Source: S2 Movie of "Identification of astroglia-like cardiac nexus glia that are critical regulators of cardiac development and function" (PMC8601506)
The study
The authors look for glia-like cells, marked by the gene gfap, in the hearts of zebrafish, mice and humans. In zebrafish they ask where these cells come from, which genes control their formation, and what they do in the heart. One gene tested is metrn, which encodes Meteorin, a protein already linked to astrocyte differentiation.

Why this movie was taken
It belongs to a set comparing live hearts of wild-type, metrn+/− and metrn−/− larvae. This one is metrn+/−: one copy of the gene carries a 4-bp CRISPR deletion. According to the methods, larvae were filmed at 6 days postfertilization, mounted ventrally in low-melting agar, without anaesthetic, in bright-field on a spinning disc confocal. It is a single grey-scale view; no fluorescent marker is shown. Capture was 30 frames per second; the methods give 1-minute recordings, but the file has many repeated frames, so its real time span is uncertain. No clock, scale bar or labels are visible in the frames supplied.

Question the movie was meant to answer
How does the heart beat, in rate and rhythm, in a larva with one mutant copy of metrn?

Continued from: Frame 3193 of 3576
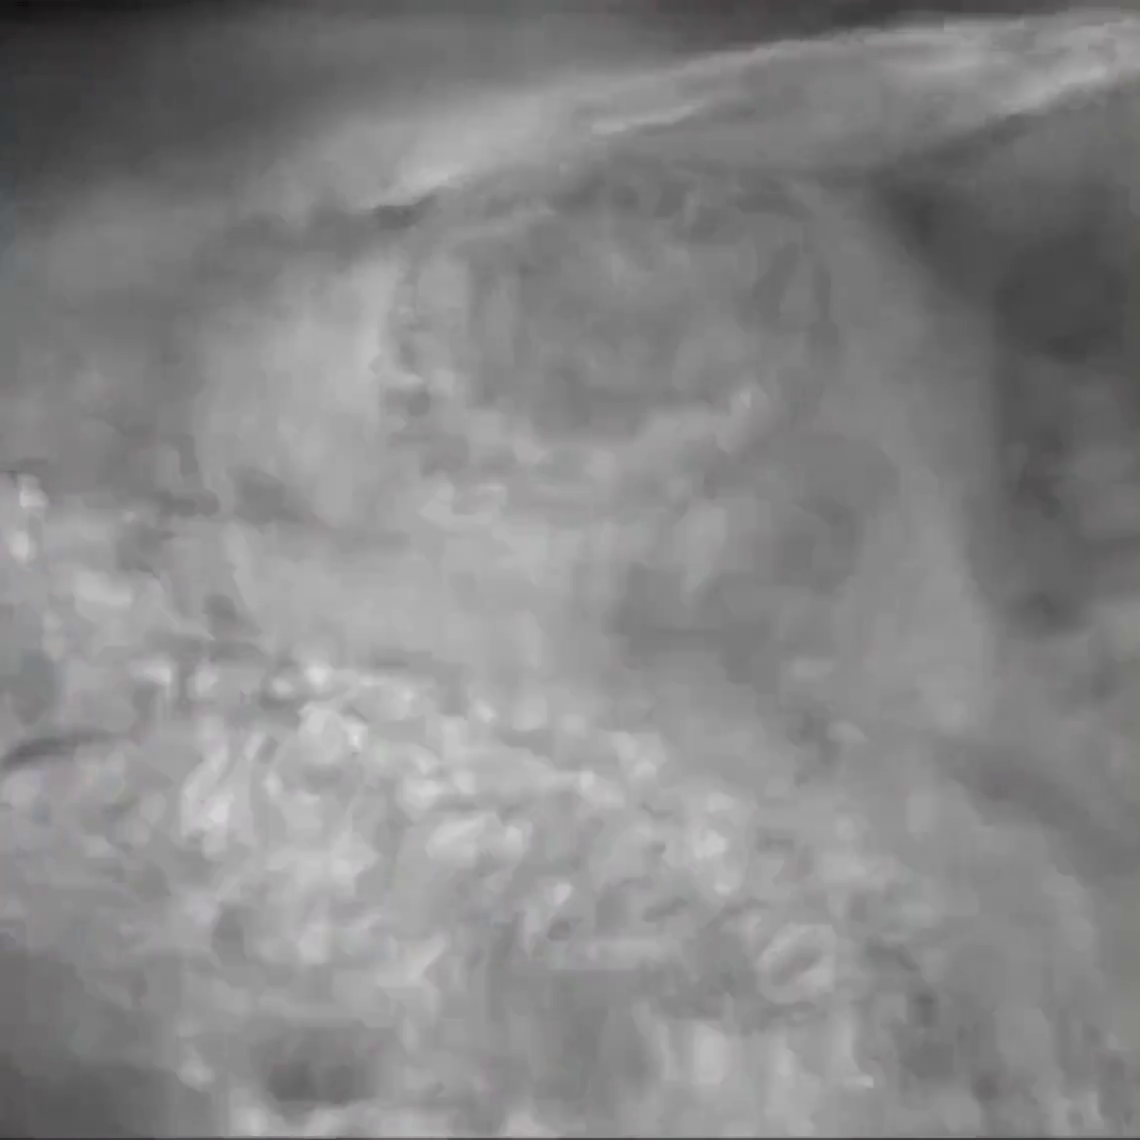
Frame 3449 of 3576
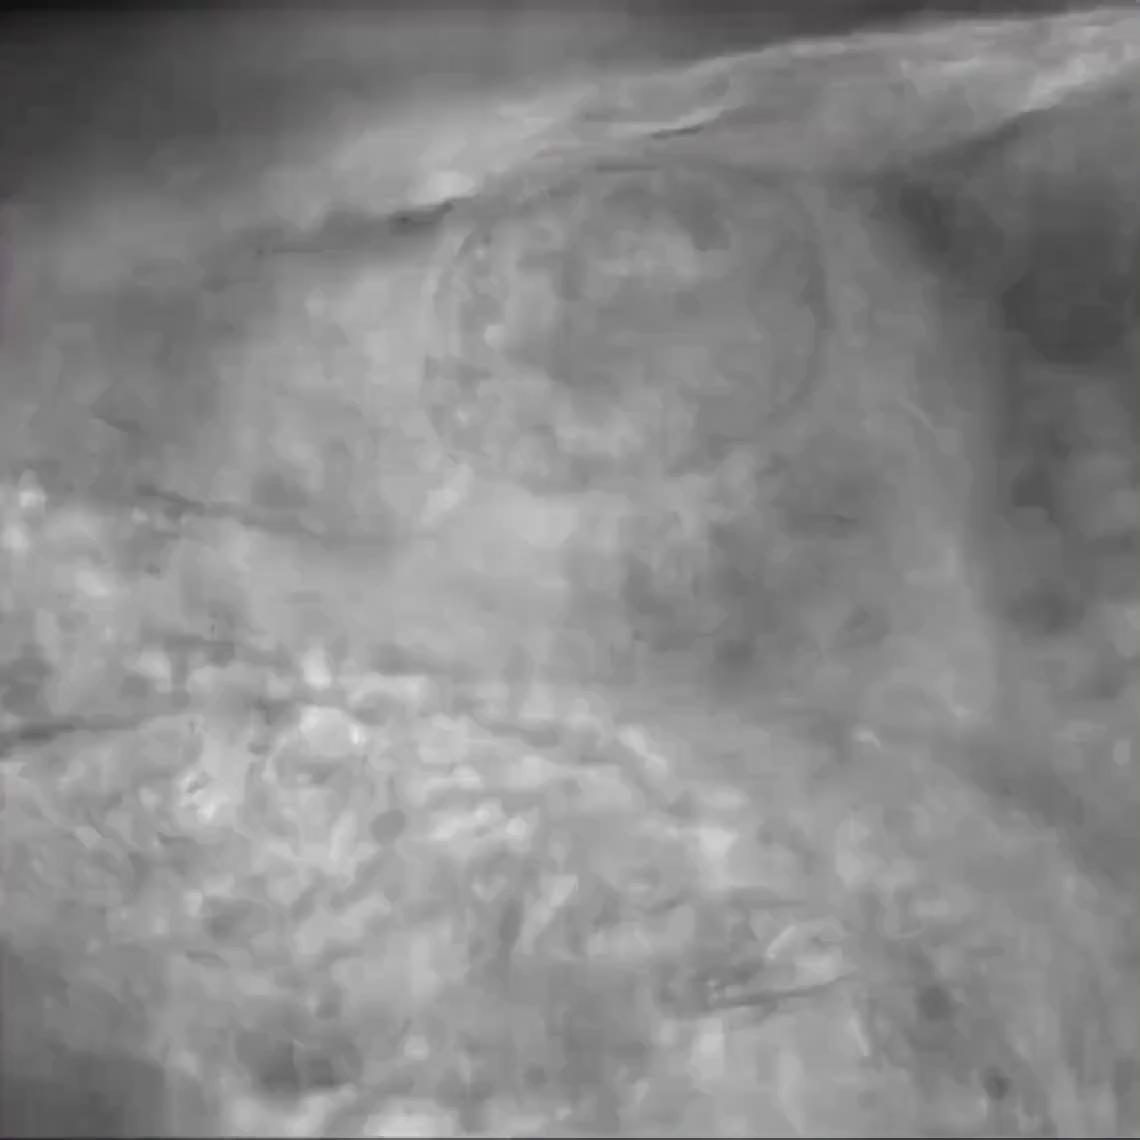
The ventricle is probably in early ejection, partly open with trabeculae along the wall away from the atrium, while the atrium is already refilling. The atrium's dark specks are probably blood cells. The ventricle had been compact at 3439 and was reopening around a smooth lumen at 3445, so a short filling came just before.

About 13 beats passed. The ventricle was full, with a faint or shrunken atrium, at 3229, 3253, 3289, 3331 and 3385, and compact beside a broad, granular atrium at 3241, 3283, 3319 and 3361. Near 3235 and 3277 it was narrowing as the atrium refilled. The atrium therefore emptied repeatedly in this stretch.

The viscera were shifted in just over half of the views with a compact ventricle, including 3319 and 3361, and in about a fifth of those with a full one. A tug from ejection is possible, but the link is loose and the cause is not shown.

The usual spacing of about 19 file frames continues with one metrn copy, with no obvious change in ventricular filling or emptying.

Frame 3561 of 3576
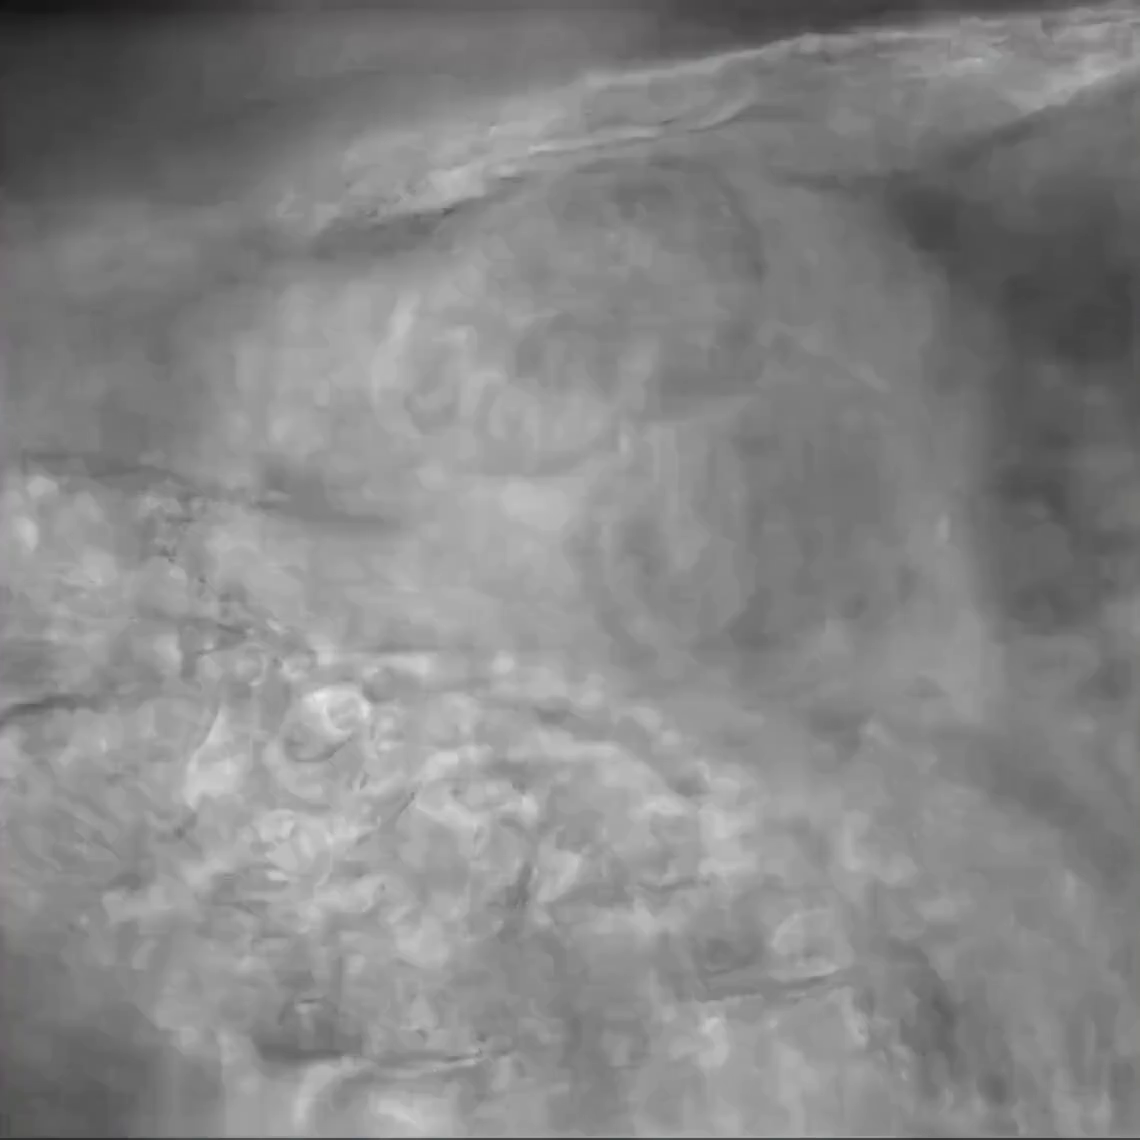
The ventricle is near the end of systole or just starting to relax, its trabeculae crowded around a small lumen beside a broad, dark atrium. Between five and six beats passed since the last note. From its partly open state the ventricle emptied by 3457, reopened around 3463 and ejected again by 3475. At 3469 its open lumen beside a darkening atrium was therefore ejection. The atrium was collapsed and the ventricle full at 3481, and full ventricles followed at 3505 and 3523, with compact ones at 3493, 3517, 3535 and 3553. At 3541 the ventricle ringed a smooth lumen just after the compact view at 3535, so it was filling.

The viscera shifted in some views of a compact ventricle, including 3553, but returned by 3559 while the ventricle was still small, so their movement only loosely follows the beat.

Near the movie's end the chambers still alternate at about 19 file frames a beat, near three a second if the file spans one minute. Ventricular stroke size looks maintained with one metrn copy, with no sustained arrest or progressive failure. Brief pauses near repeated images, and any genotype effect, still need evenly timed frames and several wild-type and metrn−/− siblings.

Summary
The larval heart is a two-chambered pump: the atrium collects venous blood, contracts to fill the ventricle, and the ventricle then ejects. From other work, atrial pacemaker cells start each beat and atrioventricular delay allows filling. Throughout this movie the chambers alternated about 184 times, once every 19.4 file frames. The ventricle was wide, with trabeculae along its far wall beside a collapsed, pale-edged atrium, at 823, 1285, 2707 and 3523. It was compact beside a broad atrium, probably packed with blood cells, at 529, 913 and 2563. Combining all beats gives the order within one. The atrium empties and the ventricle widens together in about a fifth of a beat, with a smooth, thick-rimmed lumen on the way (2119). The ventricle then narrows over roughly twice that time, its trabeculae distinct, while the atrium already darkens with returning blood (1003, 1447), and it stays compact for about a quarter of a beat. Most filling therefore coincides with atrial emptying, and the views with blood in both chambers are mostly ejection. This order assumes the slower of two possible readings of the sampled beat, which a one-minute file requires. The ventricle's full and emptied states stayed similar, with no visible progressive dilation or failure.

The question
The metrn+/− heart beats fast and almost regularly. If the file spans the one-minute recording in the methods, the rate is about 185 beats per minute. The beat stayed in step with this rhythm to within about a quarter of a beat over the whole movie, so no sustained arrest or change of rate occurred. Every atrial emptying examined closely was followed by ventricular ejection, including 2803 to 2845. Five stretches kept the ventricle small for longer than expected (43–61, 505–529, 973–991, 1237–1261, 2653–2677), and two kept it open for more than a beat (763–787, 2023–2047). Nearly all contain or follow repeated images, so capture stutter is the likelier cause, but a single pause or blocked beat there cannot be excluded. The wild-type movie, read the same way, gave about 159 beats per minute. The metrn−/− movie has too many repeated images, and its beat holds no single steady phase, so no rate is claimed for it. One larva per genotype cannot show whether losing one metrn copy changes the beat.

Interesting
1. The ventricle's trabeculae stand out along the wall away from the atrium, while the opposite wall looks thin and smooth (823, 1285). This probably reflects regional trabeculation, as known on the outer curvature (PMC8916774). I am moderately confident, since one focal plane could exaggerate it. Light-sheet imaging of a myocardial reporter across genotypes would test it.

2. The atrium refills while the ventricle is still ejecting and remains broad while it is compact (1003, 2563). Ventricular ejection may lower pericardial pressure and help draw venous blood in. The pairing is clear, but the suction is a guess. Tracking venous blood cells at high speed, before and after opening the pericardium or briefly stopping ventricular contraction, would test it.

3. The viscera shift repeatedly but only loosely with the beat: in 44% of views with a compact ventricle and 33% with a full one. Beat phase explains only a few per cent of the displacement, and the link strengthens or reverses between stretches. A separate movement of gut, jaw or body at a nearby rhythm is possible, as is a capture effect. Tracking jaw, gut and heart together with evenly timed frames, then stopping the heart reversibly, would separate these.

